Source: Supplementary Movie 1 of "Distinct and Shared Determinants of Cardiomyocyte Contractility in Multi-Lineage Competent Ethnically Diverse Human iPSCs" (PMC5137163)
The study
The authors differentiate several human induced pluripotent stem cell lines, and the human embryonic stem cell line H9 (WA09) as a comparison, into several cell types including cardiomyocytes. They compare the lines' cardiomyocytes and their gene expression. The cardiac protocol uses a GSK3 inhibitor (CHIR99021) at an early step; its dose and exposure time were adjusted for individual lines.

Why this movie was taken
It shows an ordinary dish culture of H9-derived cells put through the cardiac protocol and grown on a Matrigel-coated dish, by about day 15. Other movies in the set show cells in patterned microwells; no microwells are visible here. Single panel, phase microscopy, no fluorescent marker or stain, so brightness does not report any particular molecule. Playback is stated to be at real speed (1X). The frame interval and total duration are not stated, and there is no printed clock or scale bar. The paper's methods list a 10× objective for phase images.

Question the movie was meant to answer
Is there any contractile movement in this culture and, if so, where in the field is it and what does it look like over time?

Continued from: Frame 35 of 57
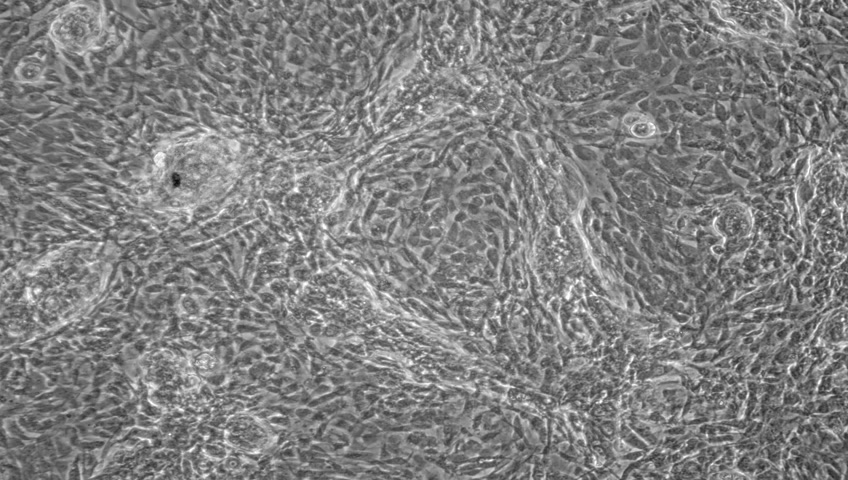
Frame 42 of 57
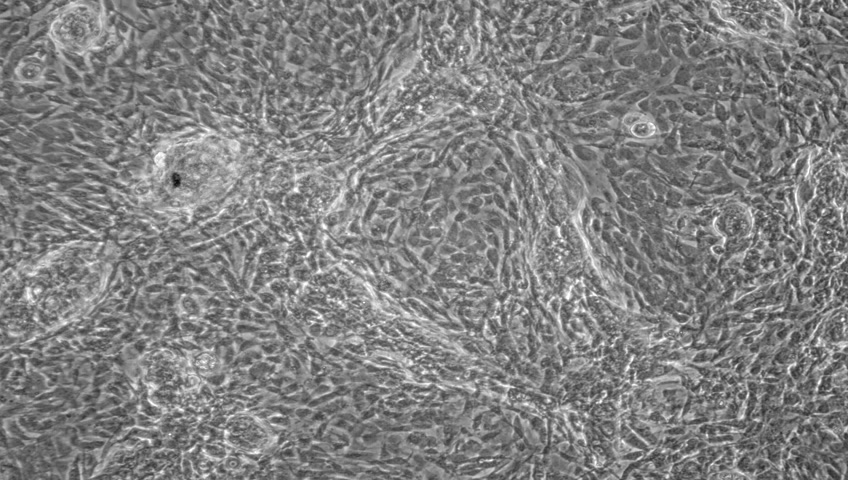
The culture contracts three more times before coming to rest. In frames 36 and 38 the mound and both granular borders move about half as far as at their peak, and in frame 40 about a quarter; the frames between show complete relaxation. The patch beyond the isolated rounded cell is near full displacement in the first two and last to fade, leaving a trace in frame 42. The small clusters beyond the lower round cell hardly move. The polygonal island is still.

All three pulls show the late pattern, in which the clusters have mostly relaxed while the distant patch is still shortened. The pattern jumped forward between frames 34 and 36 and then hardly advanced between 36 and 38. Cardiomyocyte pacemaking probably varied slightly from beat to beat here, although uneven frame timing would look the same. This is a rhythmic but not perfectly regular tissue.

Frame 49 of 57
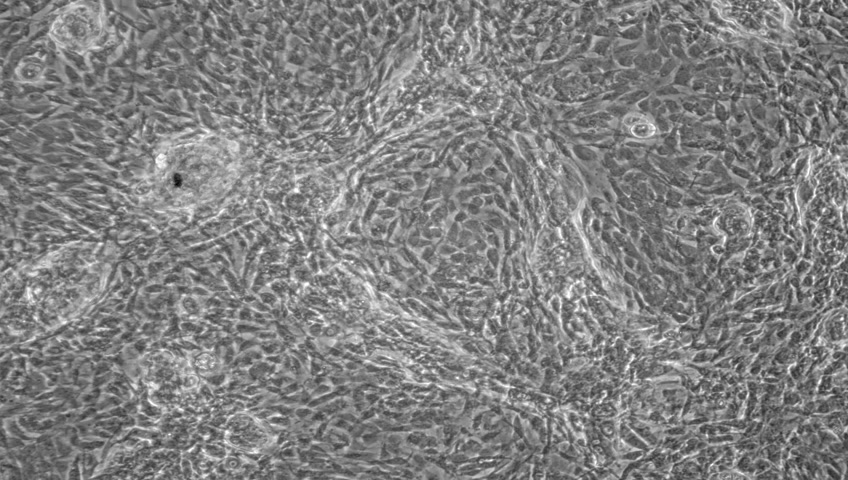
The thick tissue rests through frame 46 and then contracts twice. In frame 47 the small clusters beyond the lower round cell are almost fully displaced and the oval mound nearly so. The mound with the inclusion is about two-thirds and the island borders a third to a half, while the patch beyond the isolated rounded cell is still at rest. All patches relax in frame 48. In frame 49 the mound and both borders are at full strength, the distant patch is close behind, and the clusters have begun to fall back. The island's middle stays flat and still.

For the third time contraction reappears with the clusters leading and the distant patch trailing, so the order is reproducible. Excitation probably travels this way on every beat.

The pulls have moved to odd frames again. Quiet spells with a switch each time fit a steady beat of nearly two frames better than repeated long rests.

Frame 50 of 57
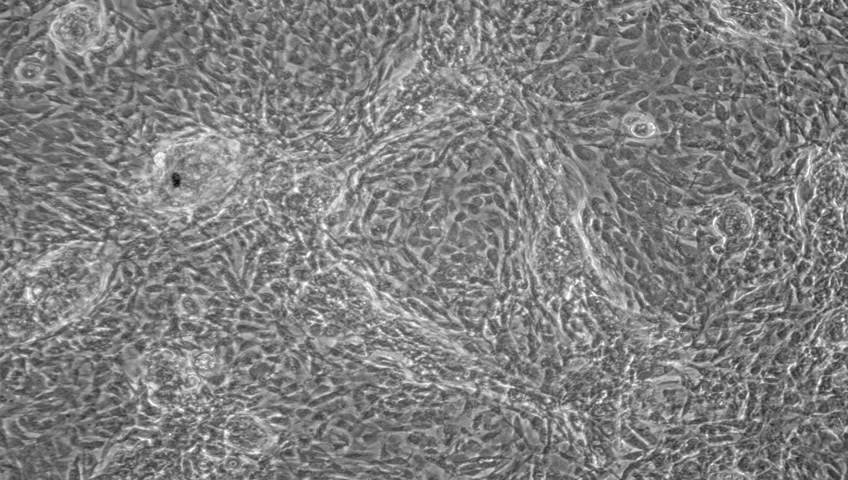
The mound and every other contracting patch relax completely again. The mound's flanks part and its inclusion returns to rest, the near and far granular bands slide back, and the patch beyond the isolated rounded cell recoils in the same step. The bright-tipped cell follows by about a quarter of the mound's distance, and the strand and lower round cell stay put. This is elastic recoil, probably as SERCA refills calcium stores and cross-bridges detach in cardiomyocytes within the thick tissue, held by firmly attached neighbours.

The pulls fell on even frames early, odd from 17 to 25, even from 32 to 40, and odd again at 47 and 49, with quiet stretches between. A steady beat lasting about 1.9 frames would give this pattern, so the quiet spells are probably sparse sampling rather than long diastole. A beat of about 2.1 frames fits equally well in timing, but would reverse the apparent order of the patches. The rate in seconds is unknown.

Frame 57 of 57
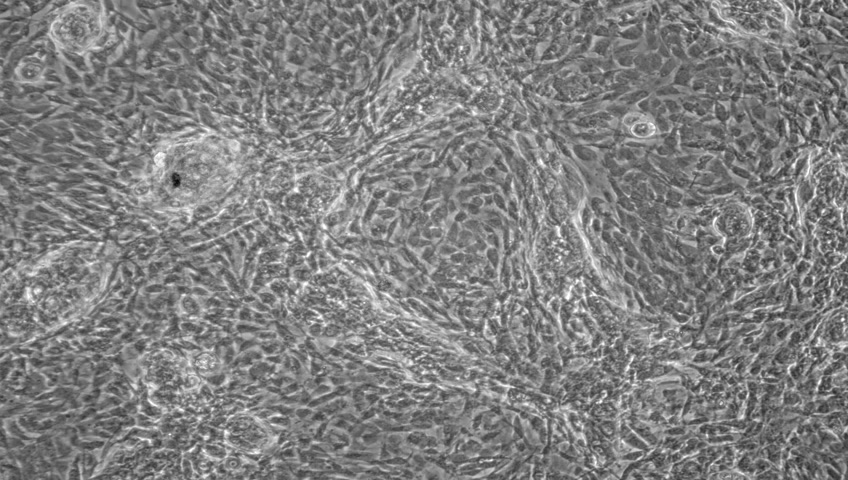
The culture gives one more substantial contraction and a faint one, then ends in its resting shape. In frame 51 the mound and granular borders move about two-thirds as far as at their peak, the small clusters beyond the lower round cell only a quarter, and the patch beyond the isolated rounded cell almost fully. In frame 53 only about a tenth remains at the mound, with more in the distant patch. From frame 54 every patch is at rest, with cells and neighbours where they began.

This gradual fade over alternate frames, last in the distant patch, is what sampling a steady beat of nearly two frames predicts; the closing stillness is probably sampled diastole rather than the end of beating. Each region's reconstructed pulse rises faster than it falls. Contraction is usually the faster phase in such cells, so this favours the reading in which the clusters lead.

Overall, the thick mounds and granular bands beat in a coordinated order, while the flat island and much of the thin sheet do not visibly contract.

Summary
In cardiomyocytes, an action potential raises cytosolic calcium, myosin shortens the sarcomeres, and calcium removal lets the tissue recoil. Gap junctions can synchronise coupled cells, while adherent neighbours resist the movement. This day-15 culture is a mosaic: thick mounds, clusters and granular bands contract repeatedly, while the flat polygonal island and much of the thin sheet do not. At peak, about a third of the field moves. Each thick patch converges on its own interior: the mound's two flanks approach each other, carrying the dark inclusion about a fifth of its width, the near granular band gathers toward its middle, and the far granular tissue moves toward its anchored ridge. Contracted states appear on alternate frames in four series (2–8, 17–25, 32–40, 47–53), with complete relaxation between. Small clusters beyond the lower round cell are displaced first in frame order and a patch beyond the isolated rounded cell last. All patches return to the same resting shape and cells keep their neighbours. Times are frame numbers only.

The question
Yes, contractile movement is present, and it is confined to thick, piled-up tissue and its immediate edges. This agrees with the authors' caption, which describes contractile 3D regions among non-contractile 2D regions. It is clearest in frames 4, 21 and 49 against 5, 22 and 50; frames 32 and 17 show it starting in the clusters. The four series and the quiet spells between them are probably one ongoing beat sampled too sparsely: the pulls switch between even and odd frames from series to series, as a beat of about 1.9 frames would make them, and the series fold into a single pulse occupying about a third of a cycle. Small departures around frames 34–38 suggest beat-to-beat variation. A beat of about 2.1 frames, one several times faster, or real bursts and pauses are not strictly excluded. An encoding artefact is unlikely, because patches change at different times within the same frames, and in a companion microwell movie some wells alternate while their neighbours rest. The rate in seconds cannot be given without the frame interval.

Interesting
1. Separate patches contract in a fixed order across tissue that barely moves. On the 1.9-frame reading, the clusters lead the distant patch by about a tenth of a beat. A pulse that rises faster than it falls supports that direction, as contraction is generally shorter than relaxation in single stem-cell-derived cardiomyocytes [PMC3984432]. Thin cells probably conduct without visible shortening; non-muscle cells can couple electrically to heart muscle [PMC4886689]. Confidence is high for coordination and moderate for direction. Faster calcium imaging and a gap-junction blocker would test it.

2. Movement is concentrated in thick tissue. Cardiomyocytes may accumulate there, aggregation may itself favour contraction, or weaker anchorage to the Matrigel may let the same force move more tissue. Confidence is high for the location, low for the cause. Staining for cardiac troponin T and α-actinin with traction force measurements would separate these; blebbistatin should abolish the movement.

3. Contractile bands and aligned bundles surround a flat, non-moving polygonal island, suggesting that distinct populations sorted along a boundary. The island could be epithelial-like, stromal, or cardiac cells too well anchored to shorten visibly. Confidence is high for the pattern, low for identity. Staining for vimentin, E-cadherin and cardiac troponin T, plus earlier time-lapse, would show what they are and how the boundary formed.

